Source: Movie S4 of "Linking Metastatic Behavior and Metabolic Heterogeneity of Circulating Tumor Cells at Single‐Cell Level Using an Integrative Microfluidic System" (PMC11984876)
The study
The authors grow HCT116 human colorectal cancer spheroids on a chip, release single cells and small clusters from them as model circulating tumour cells (CTCs), test how these behave on an endothelial layer under flow, and measure metabolites in the same cells by mass spectrometry.

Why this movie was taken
It is one example from the flow test, here with a CTC cluster. CTCs were left for 30 min on a HUVEC (endothelial) layer in a dish; a semi-open microfluidic chip was then lowered around the chosen target and ultrapure water was injected at 20 µL/min (calculated shear about 25 to 30 dyne/cm²). Single bright-field view; no fluorescent marker is shown, although CTCs were labelled red for identification. HCT116 cells average about 12 µm across. There is no scale bar or clock; a printed label gives playback speed, 1X in the first frame and 5X in the last. The spheroid layer of origin and any drug treatment are not stated.

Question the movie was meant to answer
How does a CTC cluster resting on endothelial cells behave under fluid shear?

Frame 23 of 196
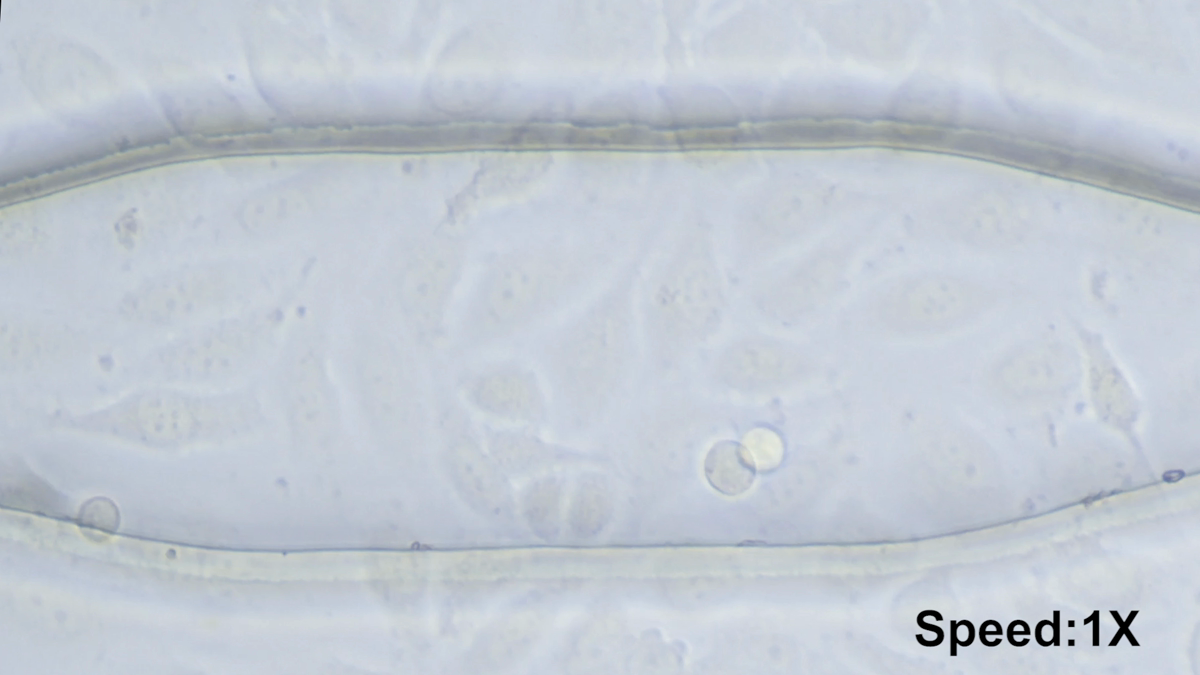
The pair of round cells near the middle of the channel is almost certainly the CTC cluster, a two-cell group of HCT116 cells resting on a bed of endothelium. The HUVECs beneath are spread thin and flat, many spindle-shaped, with faint oval nuclei and nucleoli; contrast is too low to tell whether their junctions form a continuous sheet. The chip walls now enclose this patch, and another round cell, perhaps a single CTC, lies at one wall.

Two sets of bonds matter here. In other work, tumour cells are held to endothelium first by quickly reversible selectin–ligand bonds, then by firmer integrin and CD44 contacts, while E-cadherin helps hold carcinoma cells to each other. Flow will pull on both, testing whether the pair stays, rolls, detaches whole or splits. Because the fluid is ultrapure water, it also imposes hypotonic stress, so swelling or lysis could follow independently of shear.

For now the two cells touch and remain smooth and round, without visible protrusions or flattening, so after 30 minutes they have settled but not spread. One looks brighter than its partner, probably because it sits higher, perhaps with less endothelial contact. One frame cannot show whether flow has begun or how firmly they are attached.

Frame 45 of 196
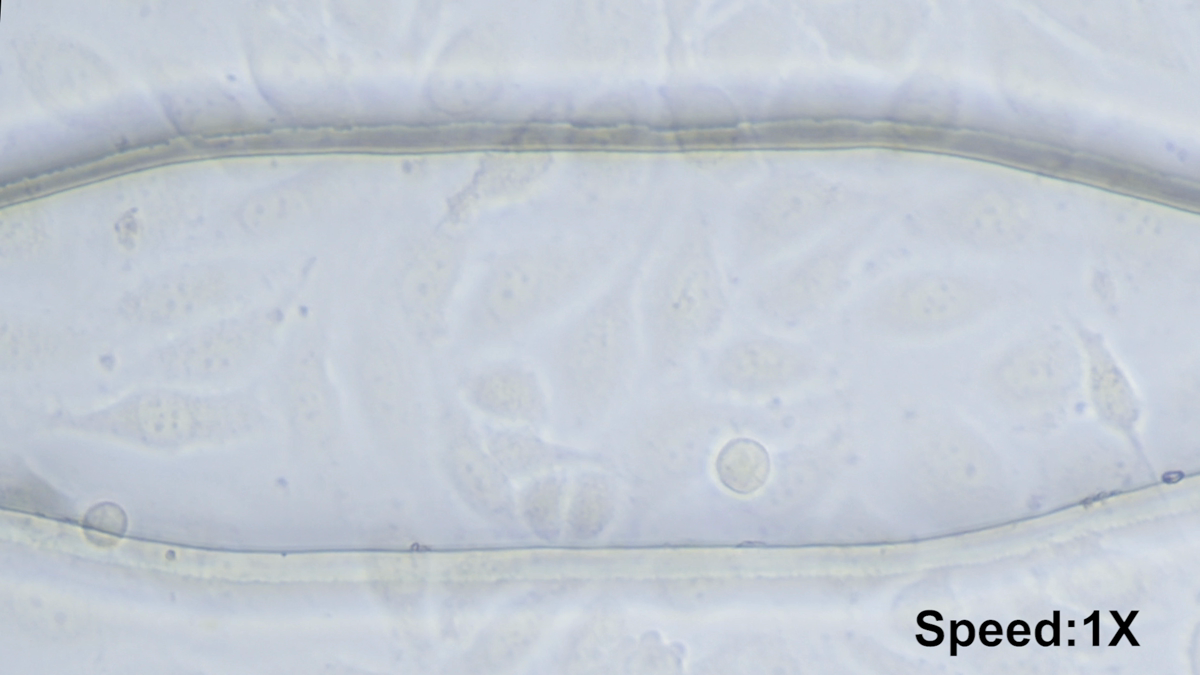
The cluster comes apart under what is now very probably flow: one cell is lost and its partner holds to the endothelium. The lost cell, which began partly overlapping its partner and probably perched on it, first swings outward toward the spindle-shaped HUVEC until the two sit side by side. It also loses its brightness, consistent with sinking toward the endothelium and the focal plane. While they still touch, the anchored cell is dragged the same way by about a tenth of its width, so cell–cell bonds are probably passing load to its endothelial attachment. Their contact narrows to a point and then fails within a single step, as if load had concentrated on fewer bonds. The lost cell was most likely swept away whole, since no ghost or debris remains, but its exit was not captured and hypotonic lysis is not fully excluded.

The remaining cell does not recoil. It moves another tenth of its width in the step of the loss and then settles about a quarter of its width from where it began, rounder than before. The cell at the wall shifts the same way in that step while the HUVECs barely move. A shared direction points to fluid drag, probably running toward the spindle-shaped HUVEC, acting on a compliant or slipping attachment. The endothelial bonds outlasted the cell–cell contact, though the perched cell probably had little other anchorage. The HUVECs stay in place without visible retraction.

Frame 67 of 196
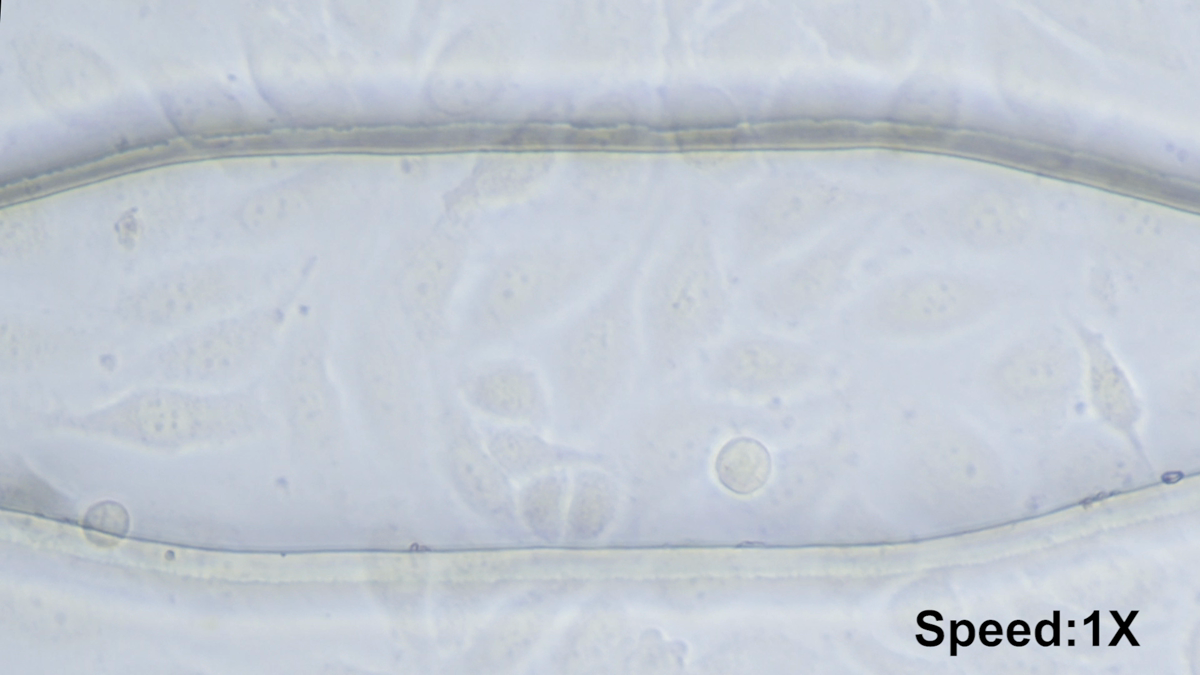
The remaining tumour cell holds firm: it stays at the same spot on the endothelium, still round and smooth, with no rolling, stepwise slipping or spreading. The shift seen when its partner left has therefore stopped. If flow is still on, its remaining bonds now balance the drag, as expected of a stable attachment rather than one being continually broken and remade. Which receptors carry that load cannot be read here. The cell at the wall also stays, but the wall may shelter it.

Both tumour cells begin to swell slowly. The anchored cell and the one at the wall each widen steadily by about 4%, roughly a tenth in volume if they are spheres, as expected if the ultrapure water is drawing water into them. The endothelium changes subtly too. Several HUVECs gain brighter rims, most clearly the two adjoining cells beside the tumour cell, while the rough edge of a cell near the opposite wall looks smoother and some nucleoli fade. Water entry could thicken cell margins and dilute their contents. The chip walls stay equally sharp, so focus drift explains this less well, but injury remains unproven.

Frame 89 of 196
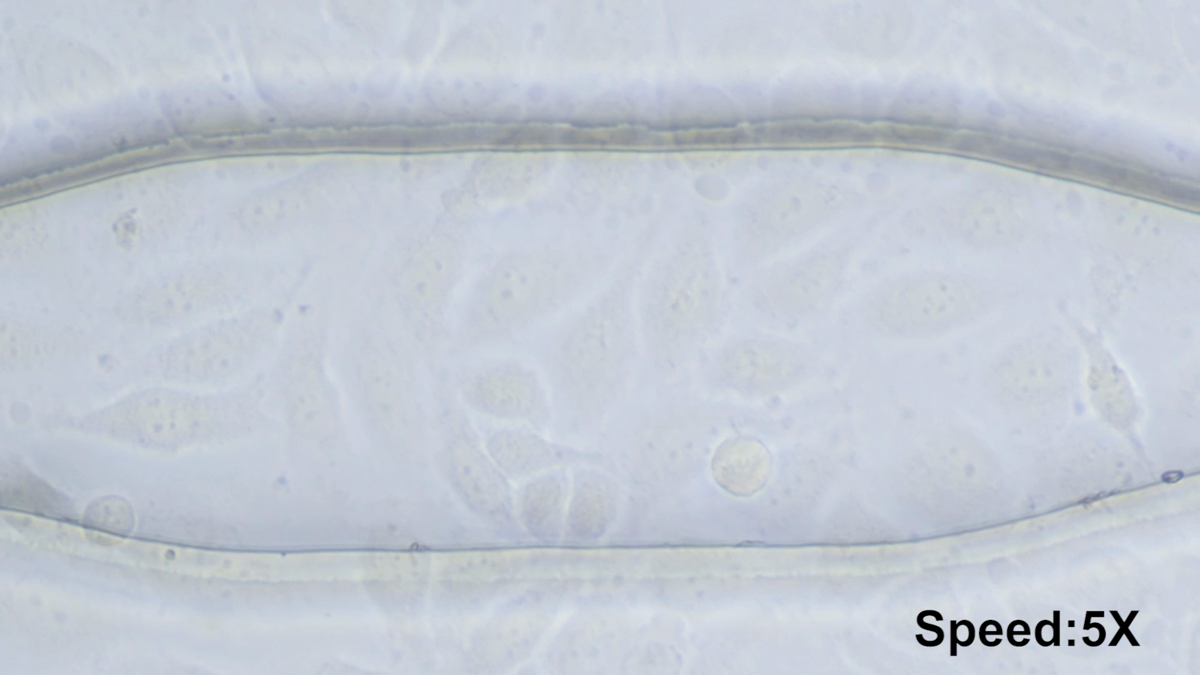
The remaining tumour cell keeps its grip through a longer stretch of real time, since playback now runs at 5X, with no rolling, spreading or net slide along the endothelium. This strengthens the case for firm attachment, provided flow is still on.

Water entry now looks more likely than before. The anchored cell appears slightly wider while staying round, and the cell at the wall also broadens and turns paler, as expected if water enters faster than the cells can release solutes and dilutes their contents. The increase is small, roughly a tenth in diameter, and focus could contribute.

The HUVECs keep their places, but their margins stand out more clearly, especially in the group beside the tumour cell, and the spindle-shaped cell's thin tail fades. A few faint, smooth round bodies also appear over the layer; these may be membrane blebs from swelling cells, though drifting material is possible. No cell visibly bursts, so the swelling so far has not broken the tumour cell's adhesion.

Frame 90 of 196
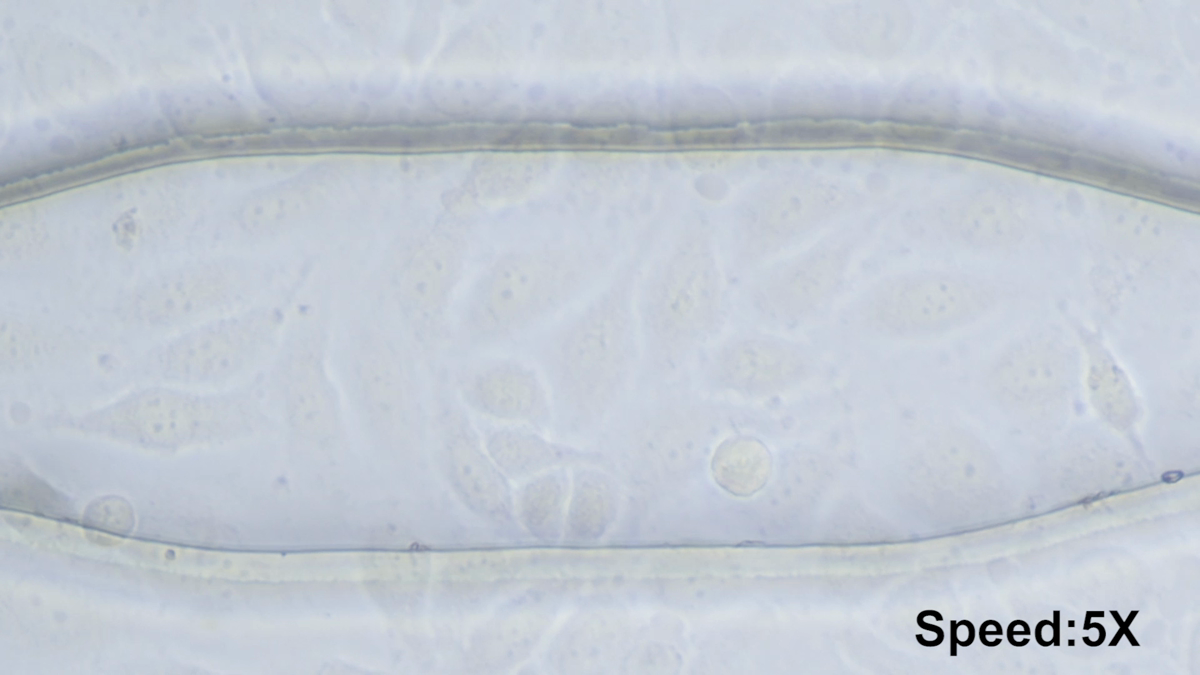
The system does not visibly change over this single-frame step. The anchored tumour cell keeps its position, round outline and width, and the HUVECs and the cell at the wall also hold their shapes. Even at 5X playback the interval is very short, so this adds little to the evidence for firm adhesion. It does suggest that any water-driven swelling is gradual, with no sudden bursting here.

The faint round bodies over the endothelium are informative because they stay in place, including the one near the wall opposite the tumour cell. Free material should be carried along if flow is on, so drifting now looks less likely than blebs still joined to HUVECs, although debris stuck to the layer would behave the same way.

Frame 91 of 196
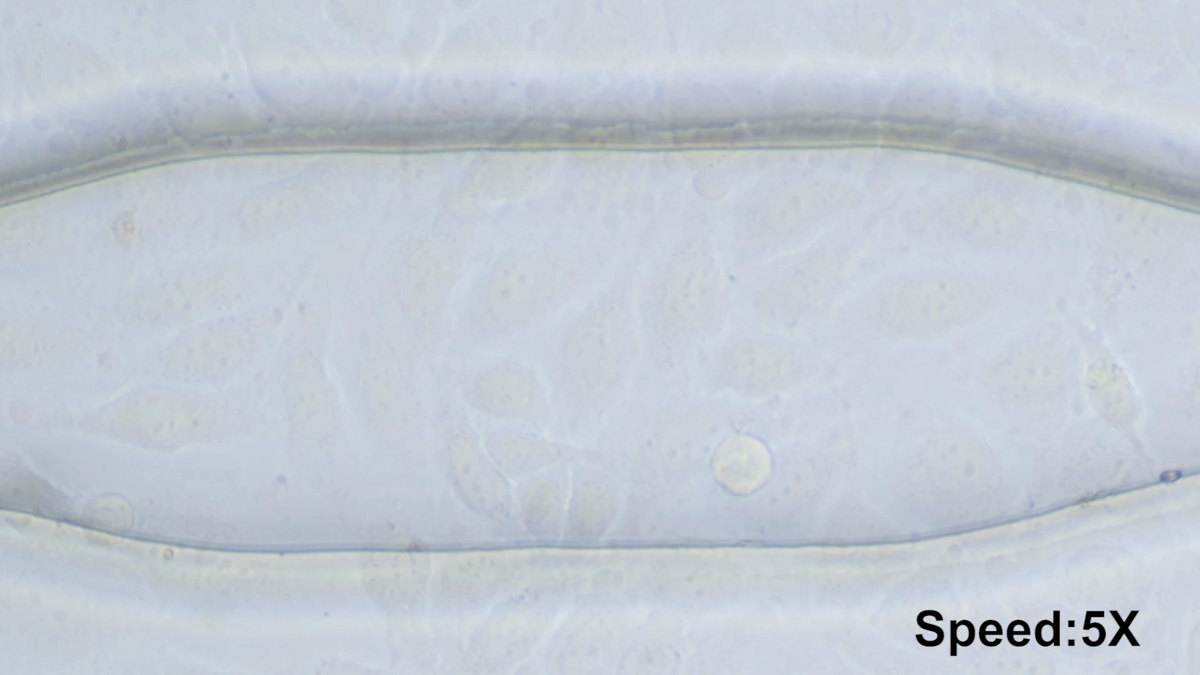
The anchored tumour cell still holds to the endothelium, with the same position, round outline and width, so its bonds show no slip over this step. Its interior turns smooth and pale at once, the cell at the wall fades and the HUVEC nucleoli dim.

These changes are too abrupt and too widespread for water entry: the chip walls and the debris on them blur in the same frame, so a focus change, perhaps at a cut, explains most of them. They do not show lysis or loss of cytoplasm. Because focus alone can fade nucleoli and alter cell margins this much, my earlier use of those signs as evidence of HUVEC swelling should be weakened.

The rounded body near the wall opposite the tumour cell stays in place, now pale with a thin rim. That still fits an attached bleb, though stuck material remains possible. The HUVECs do not visibly retract.

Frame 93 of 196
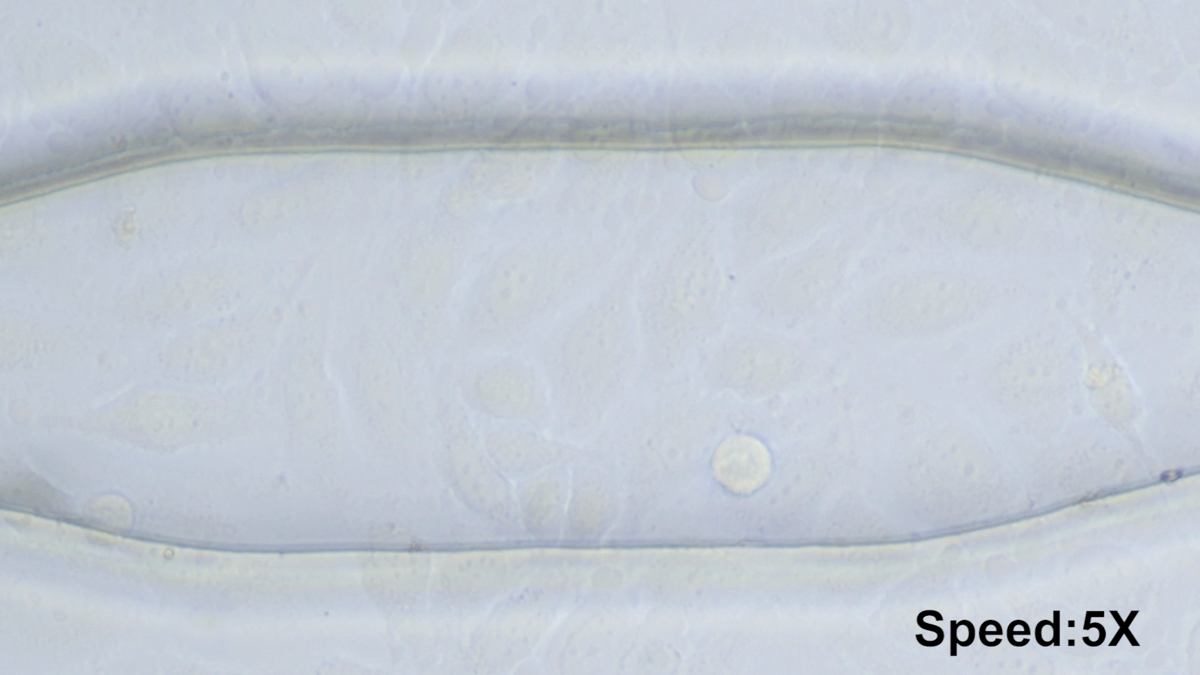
The anchored tumour cell keeps its grip on the endothelium, with the same position and round outline and only about 1% more width. Its interior looks mottled again after appearing smoother, which supports the earlier view that it had not lost its contents. Its width continues smoothly from before the change in appearance, so no long interval seems to have been skipped.

Several HUVECs lose further contrast between nucleus and cytoplasm, and many nucleoli fade. The paired cells beside the lower wall keep the same outlines and central bodies; only their texture softens. In the spindle-shaped cell near the chip's end, a cluster of granules at one end of the body turns bright, probably vesicles seen at a new focal level. The chip wall softens in the same step, so refocusing explains most of this. It gives no new evidence of dilution, leaky membranes or HUVEC lysis.

The rounded body by the upper wall stays put, still consistent with an attached bleb. The layer does not peel away, so the tumour cell's foothold persists.

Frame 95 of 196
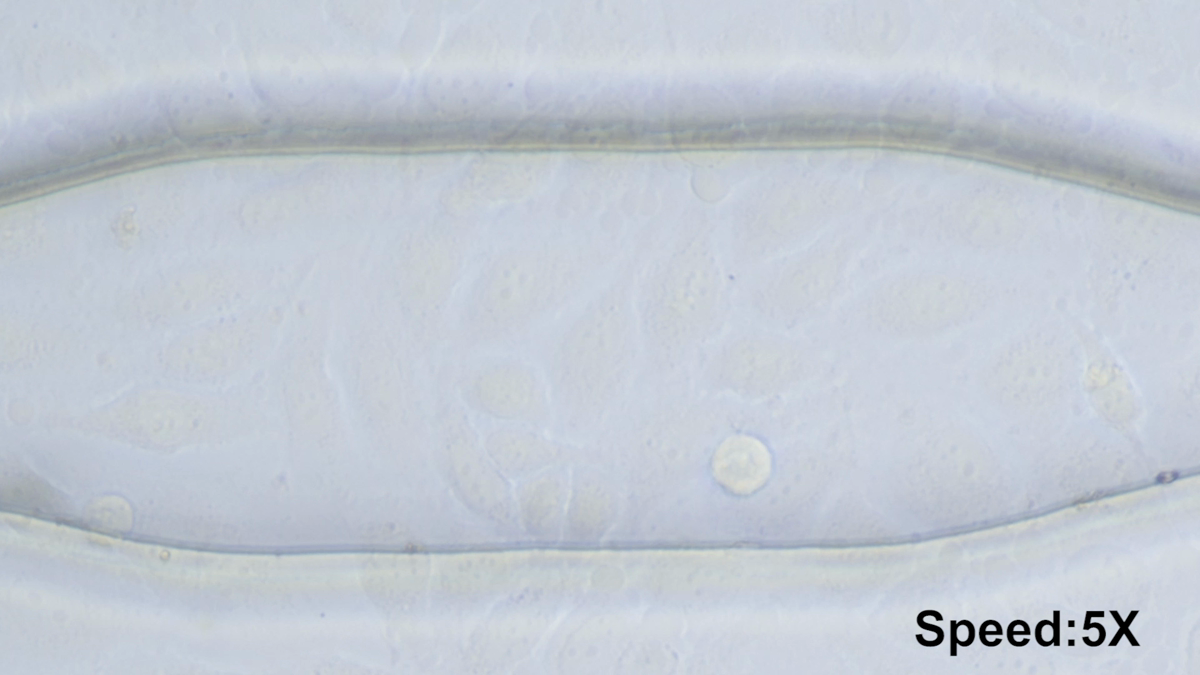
The anchored tumour cell keeps its place and its round, mottled appearance, so its endothelial bonds still show no slip, and there is no sign that it is bursting or starting to spread. It is only about 1% wider, in keeping with the slow swelling already under way.

The HUVECs keep the altered look they took on just before. Nuclei and cytoplasm contrast weakly, the paired cells by the lower wall keep their outlines, and the spindle-shaped cell near the chip's end keeps its granular cluster and both thin tails. The contrast softens only slightly more, and the chip walls change again in the same step, so this looks like the last part of a refocus rather than a new response of the cells. From here the endothelium is seen at a different focal level, and its contrast cannot be compared directly with earlier frames.

The pale rounded body by the upper wall also stays attached. No HUVEC visibly peels or retracts, so the tumour cell's substrate remains in place.

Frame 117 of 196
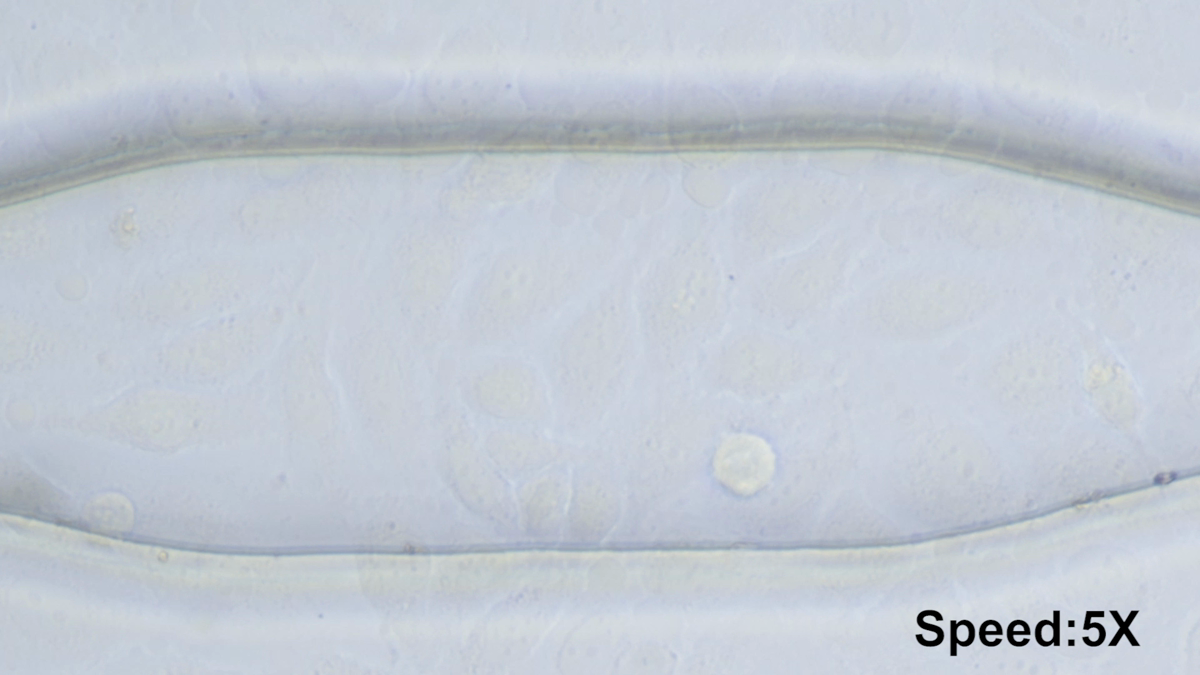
The tumour cell keeps its grip but begins to yield as it swells. It widens by about 4%, and its centre moves by about a twentieth of its width toward the spindle-shaped cell, while the HUVECs beneath stay in place. The movement starts partway through the interval and follows the probable direction of flow, so early bond stretching or slip under drag fits. Its outline becomes slightly less even, perhaps early surface stress, but it neither spreads nor bursts.

The HUVECs are blebbing. Beside the upper wall, a row of small, pale round bodies grows, and several apparently merge into one broad, smooth body, while the separate one at that wall also becomes broader and fainter. Others become clearer at the end of the channel away from the spindle-shaped cell. Growth in place strongly favours swelling blebs over stuck debris. In other epithelial cells, water or very dilute medium likewise causes blebs that merge into large vesicles (PMC7750460).

Endothelial nuclei and nucleoli lose only a little more contrast, including the thin tail of the spindle-shaped cell. The chip walls stay about equally sharp, so dilution of the cytoplasm is plausible, though slight focus drift remains possible. Adhesion persists even as the endothelial support probably deteriorates.

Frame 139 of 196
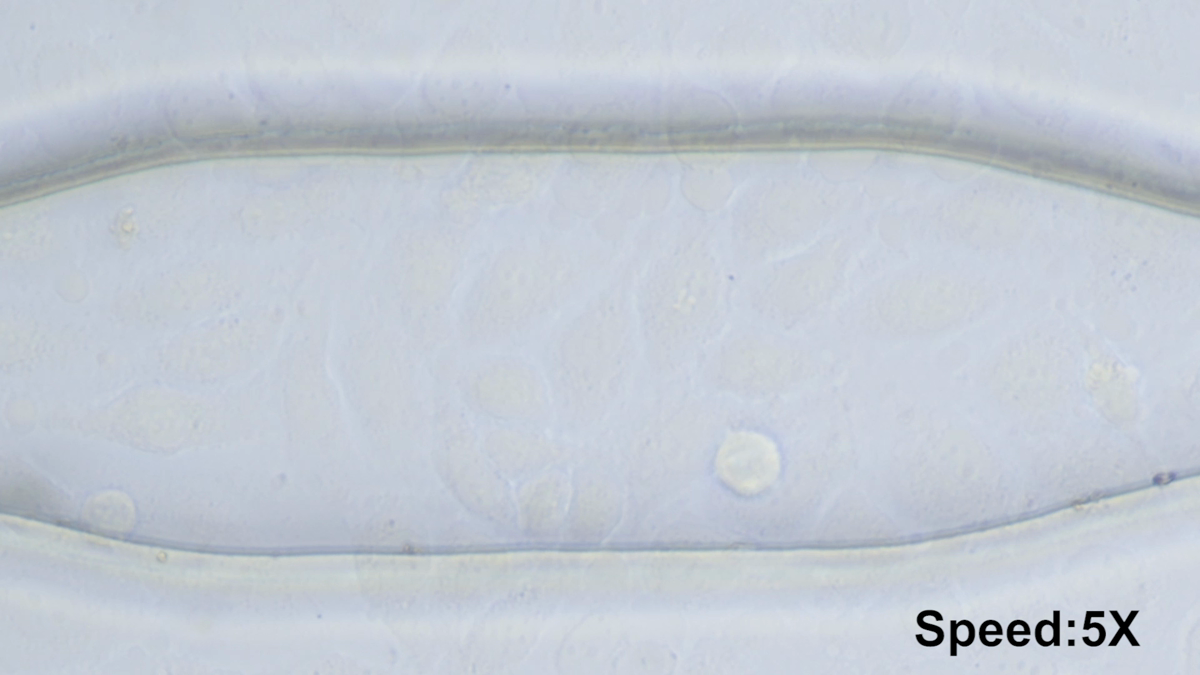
The tumour cell still holds to the endothelium but keeps creeping and swelling. It widens by about another 4% and shifts by about 6% of its width toward the spindle-shaped cell. Its trailing margin moves forward too, so this is true displacement and not just a swelling edge. A tilt or slow slip on its bonds would do this. Its outline stays uneven and becomes slightly angular, with a small corner on one side, so swelling does not simply smooth the surface; local attachments or surface stress may hold some points back.

The HUVECs continue to change slowly. Nuclei become flatter in contrast, and the spindle-shaped cell loses more of its thin tail while its body looks shorter and more granular. A bright, smooth bulge also appears on its flank, probably a bleb, which fits water entry or membrane damage better than focus does. The blebs by the upper wall hold their places. The chip walls stay similarly sharp, so refocusing is a weaker explanation. Endothelial margins remain in place without visible peeling, so the damaged-looking layer, alive or not, still anchors the tumour cell.

